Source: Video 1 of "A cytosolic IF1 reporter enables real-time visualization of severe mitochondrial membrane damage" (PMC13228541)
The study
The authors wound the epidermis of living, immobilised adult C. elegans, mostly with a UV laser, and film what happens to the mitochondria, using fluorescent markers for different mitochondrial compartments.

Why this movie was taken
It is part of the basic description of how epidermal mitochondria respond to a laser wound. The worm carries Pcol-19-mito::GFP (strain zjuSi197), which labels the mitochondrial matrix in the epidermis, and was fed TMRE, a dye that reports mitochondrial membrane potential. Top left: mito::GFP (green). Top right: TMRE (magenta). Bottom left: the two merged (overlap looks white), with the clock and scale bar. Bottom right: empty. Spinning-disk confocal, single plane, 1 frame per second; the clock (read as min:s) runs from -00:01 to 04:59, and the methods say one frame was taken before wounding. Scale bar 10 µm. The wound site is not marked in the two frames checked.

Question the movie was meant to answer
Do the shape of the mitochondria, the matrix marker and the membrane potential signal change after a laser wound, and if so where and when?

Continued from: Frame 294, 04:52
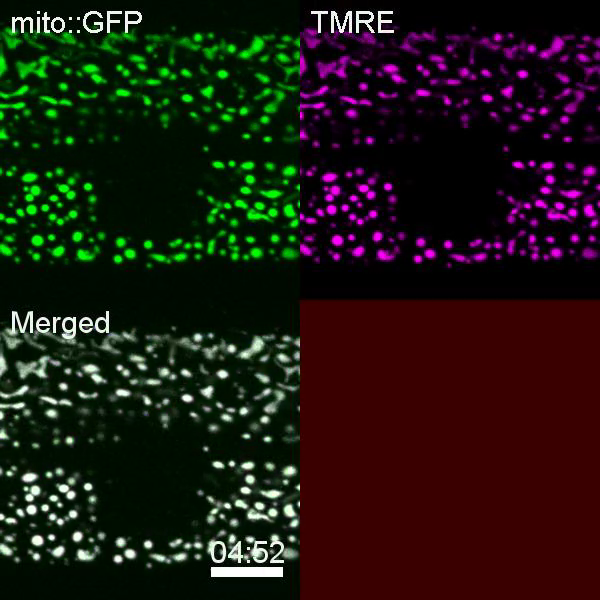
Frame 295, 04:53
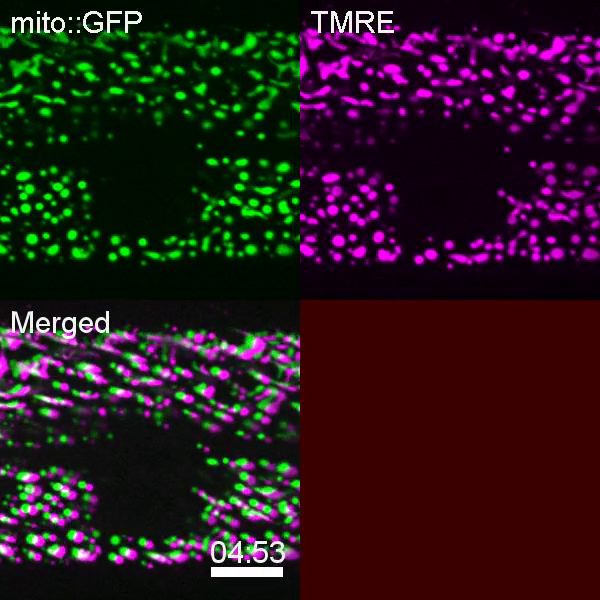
The wounded epidermis makes another small apparent movement within this second, and no mitochondrion clearly divides, fuses or collapses. GFP-labelled mitochondria all shift by about 0.9 µm, mostly along the body axis and opposite to the excursion at 04:51, while the TMRE-labelled set sits within about 0.2 µm of its 04:50 position. Because the offset is shared across the tissue, it probably reflects movement between the two exposures, from muscle activity or drift. The double profiles in the merge are thus neither stretched tubules nor matrix separating from energised membrane.

The uneven energetic state is visible again, supporting my reading that TMRE at 04:52 was unreliable. Networks toward the far body edge are strongly stained, the seam-like strip is weak, and the oval across the gap beside the seam that lost potential at 04:46 to 04:48 still lacks a TMRE partner once the offset is allowed for. Real potentials are unlikely to equalise and diverge this fast. Spheres remain round, the angled profiles persist, and no labelled mitochondria enter the gap.

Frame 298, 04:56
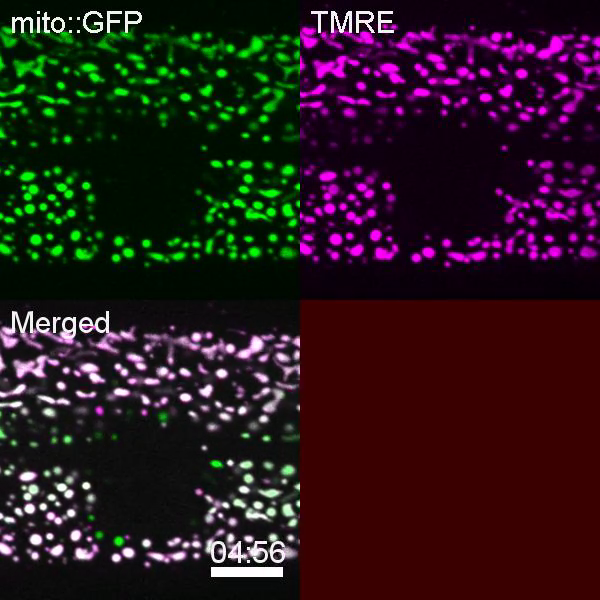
The wounded epidermis keeps its mixed energetic state, and with the two markers overlapping again at 04:56 that state can be read directly. In hyp7, the GFP-bright bead near the body edge and the oval across the gap beside the seam still lack TMRE, so their inner membranes probably can't sustain a gradient. A few GFP-poor mitochondria at the gap edge and beyond the seam hold strong TMRE, so matrix marker content and potential remain uncoupled. The seam-like strip stays weak in TMRE. These differences match those seen before 04:52, which makes genuine equalisation at that second very unlikely.

The separation of roughly 1 µm lasts through 04:54, shrinks at 04:55 and is gone at 04:56, when both marker sets rest together about 0.2 µm from where they lay at 04:50. The worm has therefore moved a little, and a fixed misregistration would not have reversed direction between 04:51 and 04:53. Movement sampled at different moments by the two exposures fits, although an alignment error may contribute.

Spheres remain round, no network reforms, and no labelled mitochondria enter the gap.

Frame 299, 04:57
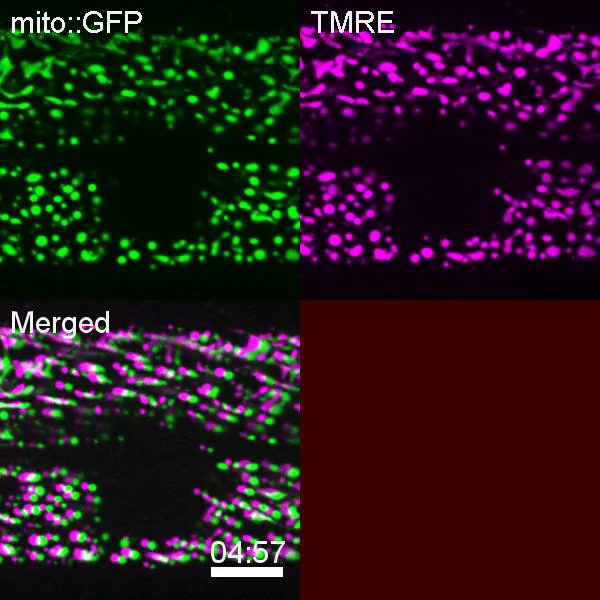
The wounded epidermis holds its mixed energetic state, and the sudden separation of the two markers over this second is not matrix leaving energised mitochondria. GFP-labelled mitochondria on every side of the gap step together by just under 1 µm, mostly along the body axis, keeping their shapes and neighbours, while the TMRE-labelled set moves only slightly the other way. Both borders of the gap shift equally, so the wound is not closing. Organelle transport would not move hundreds of mitochondria in step. This mirrors the jump at 04:53 in the opposite direction, so a to-and-fro body movement sampled differently by the two exposures remains possible alongside channel misalignment; these frames can't decide between them.

Allowing for the offset, the GFP-bright bead near the body edge and the oval across the gap beside the seam still lack TMRE partners, so their depolarisation persists. Spheres stay round, no network reforms, and no labelled mitochondria enter the gap.

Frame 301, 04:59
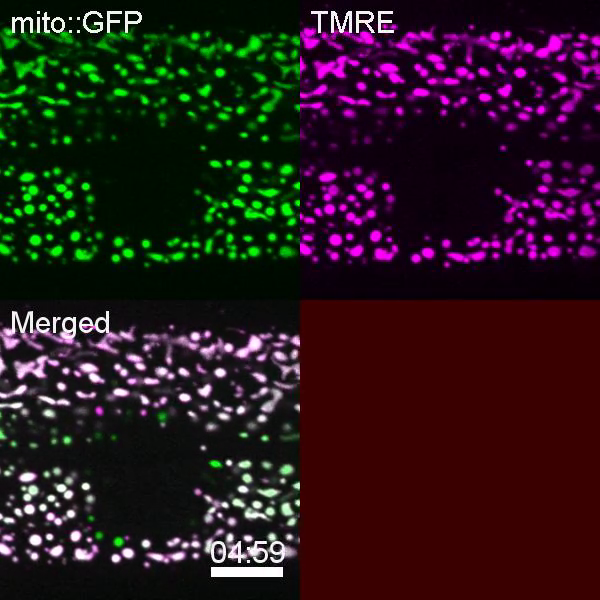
The wounded epidermis ends the movie in the same mixed energetic state, and no mitochondrion visibly divides, fuses or changes potential over these two seconds. The offset persists at 04:58, then GFP-labelled mitochondria step back by about 1.1 µm onto nearly stationary TMRE partners at 04:59. Both sets end about 0.3 µm from their 04:50 positions, so the worm has moved slightly; movement between exposures and a frame-alignment error both remain possible causes of the offsets.

With the markers aligned, the GFP-bright bead near the body edge and the oval across the gap beside the seam still lack TMRE, probably through an unsealed inner membrane or failed respiration. A few TMRE-rich, GFP-poor mitochondria remain around the gap, so matrix marker and potential are still uncoupled. Most surviving mitochondria nearby are energised but round, while some toward the far body edge remain elongated. Five minutes therefore allows substantial recovery of potential, but neither tubule rebuilding nor the return of labelled mitochondria to the gap, now about 14 µm long. Mitochondria that lost both matrix marker and potential could still lie within it unseen.

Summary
Hyp7, a thin epidermal syncytium, keeps its mitochondria energised by respiration; mito::GFP marks their matrix and TMRE their potential. Before wounding (-00:01), most are long tubules positive for both. At 00:00–00:01 many mitochondria well beyond the site of matrix loss lose TMRE while keeping GFP, beside others that stay energised. By 00:03 the depolarised ones shorten and round. The GFP-free gap is about 6 µm long at 00:00 and nearly 15 µm by 02:33, as mitochondria at its edge lose matrix signal or leave the plane. The visible tissue also stretches by about 12% along the body axis within 25 s, then slowly shortens after about 02:30, probably body lengthening and recovery rather than wound closure.

Potential returns from 00:06, at different times in different organelles, and continues past three minutes. This suggests that many inner membranes reseal. Meanwhile fragmentation spreads into energised mitochondria until about 00:38; in other wounded worms it needs cytosolic calcium and MIRO-1 but not DRP-1 (PMC7044169). From about 01:17 shape barely changes. At 04:46–04:48 one recovered mitochondrion collapses again. At 04:59 most near the gap are energised but round, a few are depolarised, and the gap holds no labelled mitochondria.

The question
Yes: all three change, and the movie answers where and when clearly, but mechanism only partly. Matrix GFP disappears at the presumed wound at 00:00, and the gap later extends. Potential falls by 00:01 in selected mitochondria around it and recovers in many from 00:06 (compare 00:23, 02:33 and 04:59). Shape changes from 00:01–00:03 nearby and by 00:38 farther out, while some mitochondria toward the far body edge stay elongated. A gap in these markers is not proof that mitochondria are absent: another movie of the study keeps outer-membrane TOMM-20 where matrix GFP is lost. With one worm and one plane, brightening or fading of both markers together is mostly focal, and TMRE uptake may lag potential. The 04:52 TMRE image shows GFP signal, and the offsets at 04:51–04:58 are movement between exposures or misalignment.

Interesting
1. Neighbouring mitochondria recover at different times or not at all, yet two sister fragments of one tubule recover together at 00:06, and one recovered oval fails within three seconds at 04:46–04:48. The fate probably lies in each organelle's own inner membrane. I am confident of the heterogeneity, less of the cause. Imaging matrix calcium with TMRE would test calcium load; mcu-1 mutants alone may not suffice, since calcium still enters their mitochondria after injury (PMC13655164).

2. Energised mitochondria fragment without visible depolarisation, and regaining potential does not restore tubules within five minutes. Shape and potential are therefore partly separable; I am fairly sure. Repeating this two-marker movie in miro-1 and gtl-2 mutants, which limit wound-induced fragmentation (PMC7044169), would show whether the early rounding of depolarised mitochondria is separate swelling.

3. A bead at the gap margin loses matrix GFP gradually over about 90 s while depolarised, then regains strong TMRE from 02:00 and keeps it to 04:59. Leakage followed by resealing fits better than laser bleaching, but this is one clear case. A second matrix marker of another size would test it.

